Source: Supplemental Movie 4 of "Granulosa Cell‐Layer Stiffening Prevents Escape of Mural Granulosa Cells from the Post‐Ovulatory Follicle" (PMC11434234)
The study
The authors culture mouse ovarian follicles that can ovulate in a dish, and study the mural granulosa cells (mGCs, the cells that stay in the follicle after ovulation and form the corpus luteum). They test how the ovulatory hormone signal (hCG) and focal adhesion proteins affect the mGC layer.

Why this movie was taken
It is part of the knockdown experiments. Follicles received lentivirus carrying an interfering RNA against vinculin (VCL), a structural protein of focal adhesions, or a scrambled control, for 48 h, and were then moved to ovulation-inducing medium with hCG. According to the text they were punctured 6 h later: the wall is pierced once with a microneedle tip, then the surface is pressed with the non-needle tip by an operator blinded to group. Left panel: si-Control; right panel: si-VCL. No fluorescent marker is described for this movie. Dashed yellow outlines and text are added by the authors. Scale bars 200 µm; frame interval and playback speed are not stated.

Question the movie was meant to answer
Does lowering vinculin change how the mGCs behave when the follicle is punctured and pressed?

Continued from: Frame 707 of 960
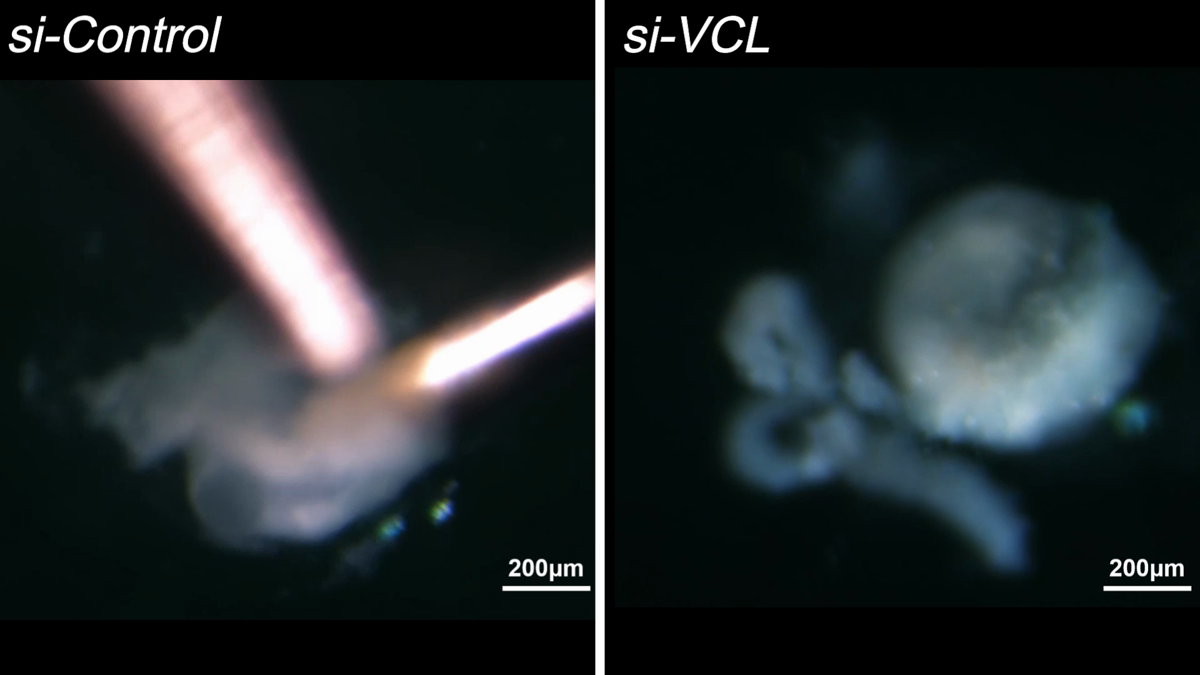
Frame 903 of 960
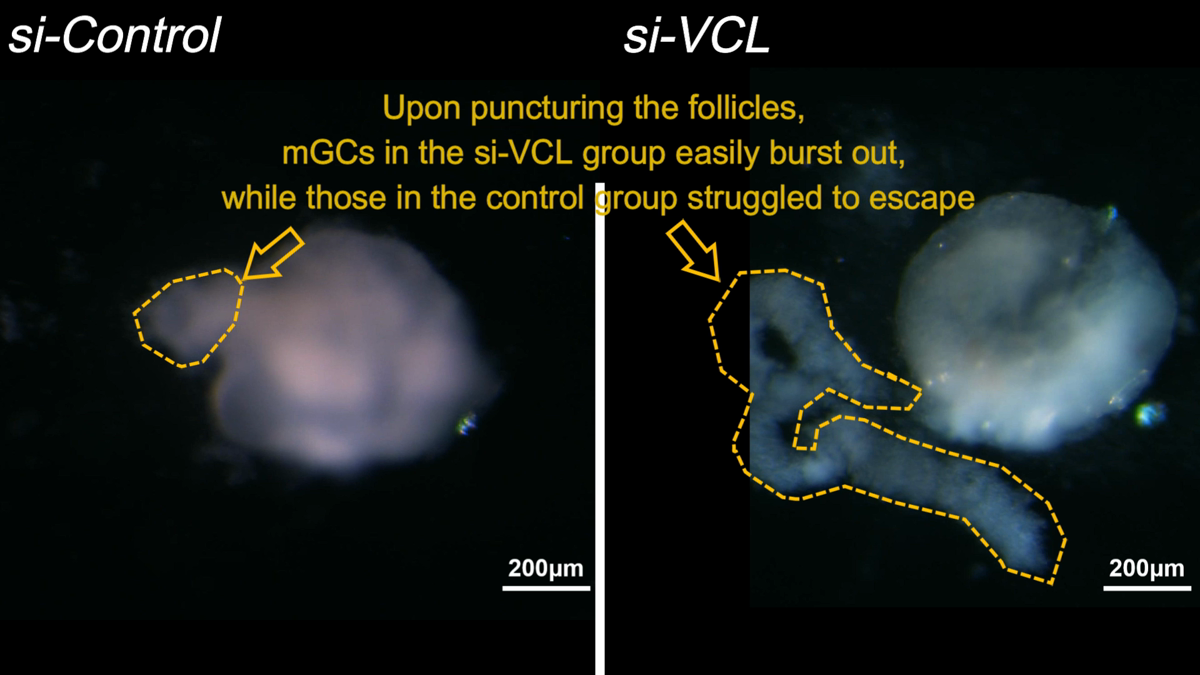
The control follicle, now free of its tools, recoils into a lobed body about 0.6 mm across and visibly keeps most of its opaque tissue. Its outlined clump spans only 0.2-0.25 mm, with faint ragged wisps beyond it, so the 0.3 mm "ragged sheet" I described was probably clump and body overlapping under load.

The vinculin-depleted follicle is also round, yet its mGCs remain outside as a folded cord, roughly 1.5 mm along its bends. Sharper focus and the authors' outline favour the short piece near the margin being the neck rather than a fragment. An opaque crescent remains inside, so release is partial.

Both tissues then stay essentially unchanged, probably as a held picture, which says nothing about later stability. The endpoint supports vinculin helping mGCs resist expulsion, probably by reinforcing integrin-talin-actin anchorage while cell-cell contacts hold the cord together. "Easily burst out" needs qualifying: visible release accompanied pressing, with force, hole size and knockdown unmeasured here, in one follicle per group.

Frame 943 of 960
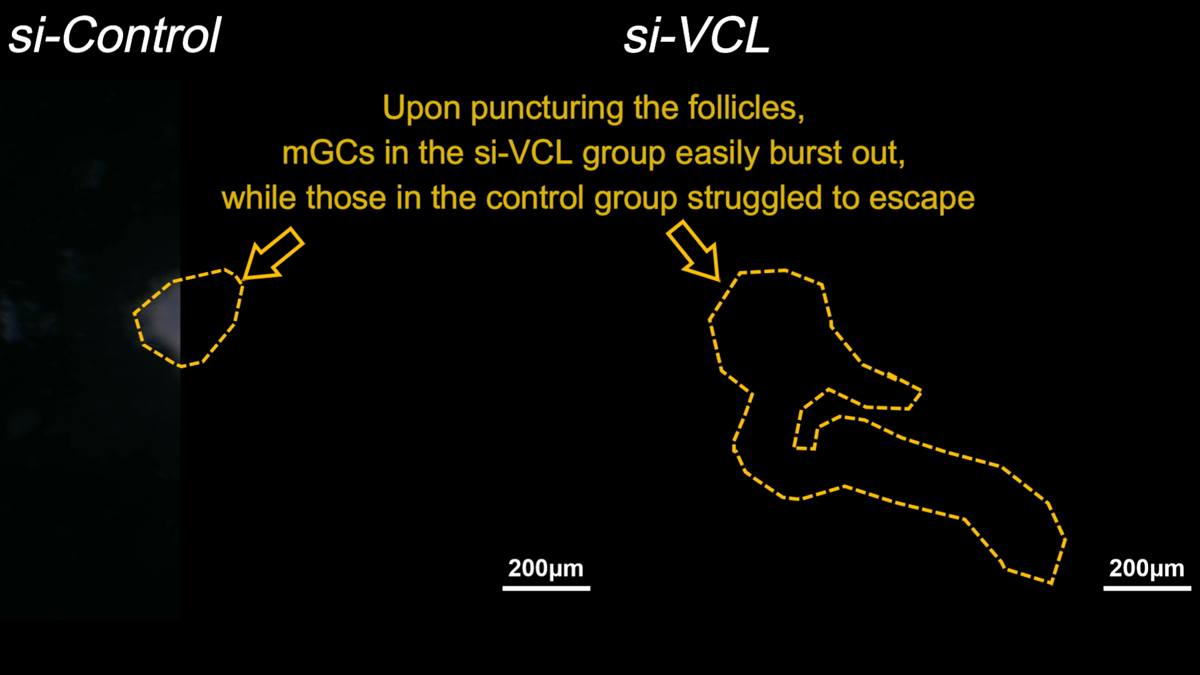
Neither follicle visibly changes: both remain in their last held state until the views are wiped away, so the disappearing tissue is an edit, not dispersal or cell death. The released mGCs do not lengthen, retract or break up while they can still be seen.

The outlines left behind put the final difference at roughly sixfold in projected area, with the vinculin-depleted cord far exceeding the control clump. They are drawn loosely, running past the cord's free end and across the holes in its loops, and the tissue itself differs nearer fivefold. Neither is a cell count, because the cord is folded and its depth is unknown. The cord itself is about 0.13 mm wide, several granulosa cells across, so it is probably a multilayered or rolled sheet.

Both follicles lost some mGCs under pressing and kept some, so this pair fits vinculin raising resistance to escape, probably through stronger anchorage. Larger matched samples with measured force, hole size and knockdown would be needed to establish that, and corpus luteum formation is not tested here.

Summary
After an LH-like signal, mural granulosa cells (mGCs) must stay in the follicle while the cumulus-oocyte complex leaves. In other cells, vinculin strengthens the integrin-talin-actin link to matrix under load; pressing a punctured follicle tests that hold. Real times are unknown, so I use frame numbers.

Up to frame 239 both follicles deformed under the tools without visible release; a possible puncture mark on the si-VCL follicle (frames 219-235) was never confirmed. As the tool sank in, the si-VCL mGCs burst out abruptly (frames 247-255) as a strand over 0.5 mm long, while the control pushed out a 0.15 mm clump more gradually. Renewed pressing extended the si-VCL strand to roughly 1.2 mm by frame 595, and the control clump roughly doubled in projected area. Later presses gave little clear further release. When the tools lifted, the follicles rounded up at least partly, but escaped cells stayed outside. By frame 903 both retained opaque tissue, probably mGCs. The ending, including frame 943, is held pictures and edits.

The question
Partly. In this pair, the si-VCL follicle lost far more mGCs when pressed, as a long connected cord, whereas the control released a compact clump. Frames 247-301, 561-595 and 903 show this best; final released tissue differs about five- to sixfold in projected area, which is not a cell count. The difference is of degree: the control also yielded, and si-VCL release was incomplete. Control follicles in the paper's talin and double-knockdown movies also lose a small clump, so some escape after knockdown control treatment is usual. "Easily burst out" implies a force that was not measured. Hole size, pressing and knockdown are not shown to match, and there is one follicle per group here. The result fits weaker mGC anchorage but does not show the mechanism.

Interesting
1. The si-VCL mGCs left as a cord that bent and folded without clearly breaking (frames 537-627), whereas in the paper's vinculin-plus-talin movie the released mGCs look like loose fragments. Cell-cell contacts or shared matrix may outlast wall anchorage, although vinculin also supports cadherin junctions (PMC5501900). Cohesion here is fairly certain; its cause, and whether the contrast holds beyond single follicles, is not. Test: stain cords for cadherin, laminin and hyaluronan, and pull them after calcium removal or matrix digestion.

2. Both follicles kept an opaque crescent or band beside translucent wall (frames 667-707, 903). Anchorage may vary around the wall, or knockdown may be patchy; pressing direction could also explain it. Moderately sure of partial retention, unsure why. Test: section pressed follicles, mapping vinculin, active integrin and mGC markers against the puncture site.

3. The si-VCL follicle rounded up after unloading while its cord stayed out (frames 537, 707), yet it ended about 20% larger in projected area than before release (frame 221), so it had probably flattened. Wall elasticity may depend little on mGC vinculin. Rounding is clear; equal stiffness is a guess. Test: indent intact follicles with measured force, and puncture them with fixed hole size and pressure.

